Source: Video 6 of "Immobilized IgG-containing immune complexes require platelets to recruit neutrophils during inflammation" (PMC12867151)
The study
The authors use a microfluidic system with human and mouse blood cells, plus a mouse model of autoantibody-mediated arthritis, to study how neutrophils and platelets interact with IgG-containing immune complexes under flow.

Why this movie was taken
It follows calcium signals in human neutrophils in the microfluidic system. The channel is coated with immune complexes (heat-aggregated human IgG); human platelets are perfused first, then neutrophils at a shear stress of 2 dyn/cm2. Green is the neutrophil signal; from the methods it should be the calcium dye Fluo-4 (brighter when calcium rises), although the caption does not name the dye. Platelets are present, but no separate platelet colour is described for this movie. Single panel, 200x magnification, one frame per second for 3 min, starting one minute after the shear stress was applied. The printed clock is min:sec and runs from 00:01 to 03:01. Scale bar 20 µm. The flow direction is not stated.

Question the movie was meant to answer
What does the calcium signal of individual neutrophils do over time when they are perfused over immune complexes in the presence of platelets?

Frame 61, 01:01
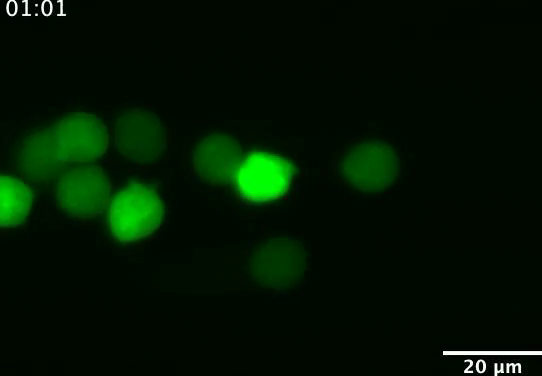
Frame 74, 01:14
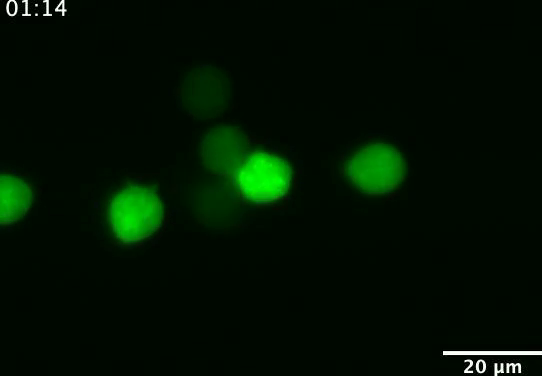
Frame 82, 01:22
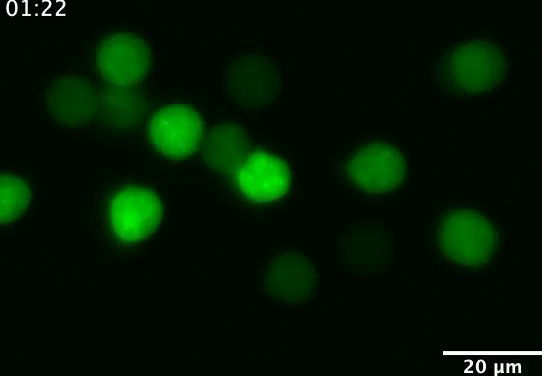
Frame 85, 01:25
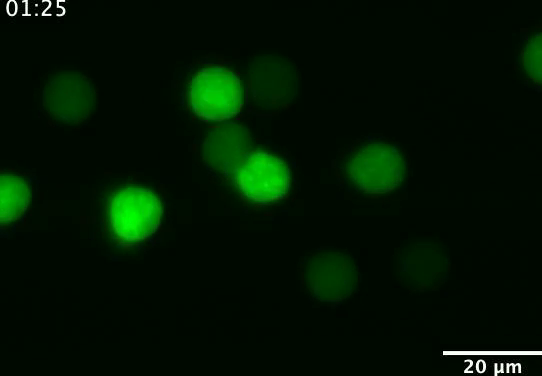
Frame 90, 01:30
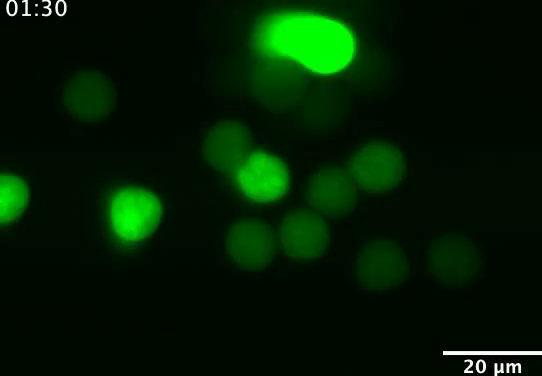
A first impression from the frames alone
Neutrophils held on the surface fire in the order they arrived, after waits of about 50-75 s. Seen in frames: the neighbour stays from 47 s and rises from about 121-129 s. The lateral cell slows by about 67-82 s and rises at 135-140 s. The slow upstream cell is in view from about 82 s and fires at 141-143 s. The very dim cell farther upstream is in view from about 98 s and brightens at 148-150 s. The edge cell climbs gradually from about 150 s toward saturation by 167 s. The sequence looks like activation spreading against the flow. Arrival order explains it more simply, because later arrivals sit farther upstream. Known from other work cited in the notes: neutrophils held on P-selectin alone at this shear wait about 75 s before calcium rises. Inference: each cell may run a contact timer, integrating receptor signals until a threshold. The waits also seem to shorten for later arrivals (about 75, 60-70, 60, 50 s), which could mean the surface or bound platelets become more stimulating with time. Earlier cells waited only about 40-57 s, so that shortening is weak evidence.

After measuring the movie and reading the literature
Most held neutrophils wait before first calcium rise
In one field, eight of nine white blood cells that were seen to arrive and then lit up waited about 34-78 seconds before a strong calcium signal and did so roughly in arrival order, but one lit up after only about 12 seconds, four did not clearly light up, and the cause of the delay is untested.

The tests this claim needs cannot be run here: several fields, late arrivals both near to and far from firing cells, and receptor blockade with calcium imaging. The one test that could be run, counting every cell with a visible arrival, came out partly against it.

Neutrophils enter from the left, slow, and then creep at about 0.1 um/s. The five cells picked by the first reader were first seen at about 47, 63, 80, 96 and 104 s and crossed 1.5 times baseline at about 125, 136, 141, 146 and 150 s. Their two- to six-fold rises are not focus changes where radius could be measured. The last two are tied.

Counting all 13 cells that stayed at least 42 s, nine rose and four did not clearly do so. Eight of the nine waited 34-78 s. The ninth, a dim cell first seen at 79 s, doubled its signal after about 12 s and then returned to baseline, firing before two cells that had arrived earlier. Another cell stayed dim for 103 s, and the left-edge cell had a small rise about 8 s after arrival. Strict firing in arrival order is therefore wrong for this field, and a fixed private timer is unlikely.

A looser delay survives. Onset follows arrival with slope 0.95 (CI 0.49-1.41) in nine responders. With the silent cells included, time on the surface explains onset better than calendar time or a constant rate (AIC 92.8, 100.6, 98.7), though the margin is small for the ten later arrivals (66.1, 69.7, 68.5). Within the five named cells the slope is only 0.41, and their arrival times correlate at 0.995 with distance from the first of them to fire, so spreading at about 2.3 um/s fits those five equally well. A dim cell 10 um from that neighbour stayed dim meanwhile, which speaks against simple spreading. The shortening of waits disappears over eight responders. Passing-cell bumps precede onset about as often as chance allows.

Such a delay is already known: human neutrophils on P-selectin at the same shear fire after about 75 s. Platelets on these complexes expose P-selectin, so a similar delay is expected, but the cause in this movie is untested. The paper itself reports waves and 'sequential activation' and shows stills of this field, without latencies. What is left as new is small: the same kind of delay in a platelet and immune-complex setting, in one field.

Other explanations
1. Local spreading or shared event (about 25%). For: five onsets fall in 25 s while arrivals span 57 s; onset correlates with distance from the neighbour (r 0.99, about 2.3 um/s), but arrival and distance correlate at 0.995, so these five cannot separate them. The far-right cell's second pulse starts at about 117-119. Against: a cell 10 um from the neighbour, arrived 131, stayed dim through the sequence, as did others; calendar time fits worse.
2. Random firing at a constant rate, order by chance (about 15%). AIC is 5.9 worse for 13 cells but only 2.4 worse for the later ten. Strict order arises in 4-6% of exponential simulations and 27% of normal ones (SD 11) for the five; those five were picked by the reader, so this is optimistic. The 12 s cell favours this rival.
3. Surface becoming more stimulating (overlaps with 1; about 8%). The shortening 78 to 46 s is seen in the five, but not over eight (tau about -0.04); the non-firing cells speak against it, and a recording that ends at 181 s favours short late waits.
4. Bumps by passing cells (about 5%). A bump falls just before onset in 5 of 7 cells, chance expectation 0.4-0.5 each, and 4-9 earlier bumps per cell did nothing.
5. Focus, glow or display artefact (under 5%): stable radius and background, first cell dims while its neighbour rises.

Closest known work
PMC5291781 (opened, passages read): human neutrophils with Fluo-4 firmly adhered on P-selectin; calcium rises after about 75 s at 0.2 Pa (2 dyn/cm2), sooner with more P-selectin or shear, and not all cells respond at lower ligand density. Same: cell, dye, shear, latency of similar size. New here: only the setting (platelets plus immune complexes) and a rough arrival order in one field, with an exception.
PMC5260098 (opened, passages read): same design in HL-60 cells.
PMC7372224 (opened, passages read): contact-dependent calcium spread in clustering neutrophils in zebrafish wounds, precedent for the spreading rival.
PMC6481737 (opened, searched for delay; no useful match). PMC3392659 (abstract only).
PMC12867151, the source: sequential activation stated, no latencies.

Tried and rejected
Strict firing in arrival order (broken by the 12 s cell). Focus or glow as cause. Bumps as triggers (near chance). Separating timer from spreading in the five by regression (confounded at 0.995). The Fisher test in a check (5 of 7 v 0 of 3, p=0.17) used the wrong status for the 12 s cell and is not relied on; likewise the a check AICs, replaced by a check. Videos 1-2 as controls (wrong interval). Searches for latency data on immune complexes or platelets found none, in openly licensed PMC papers only.

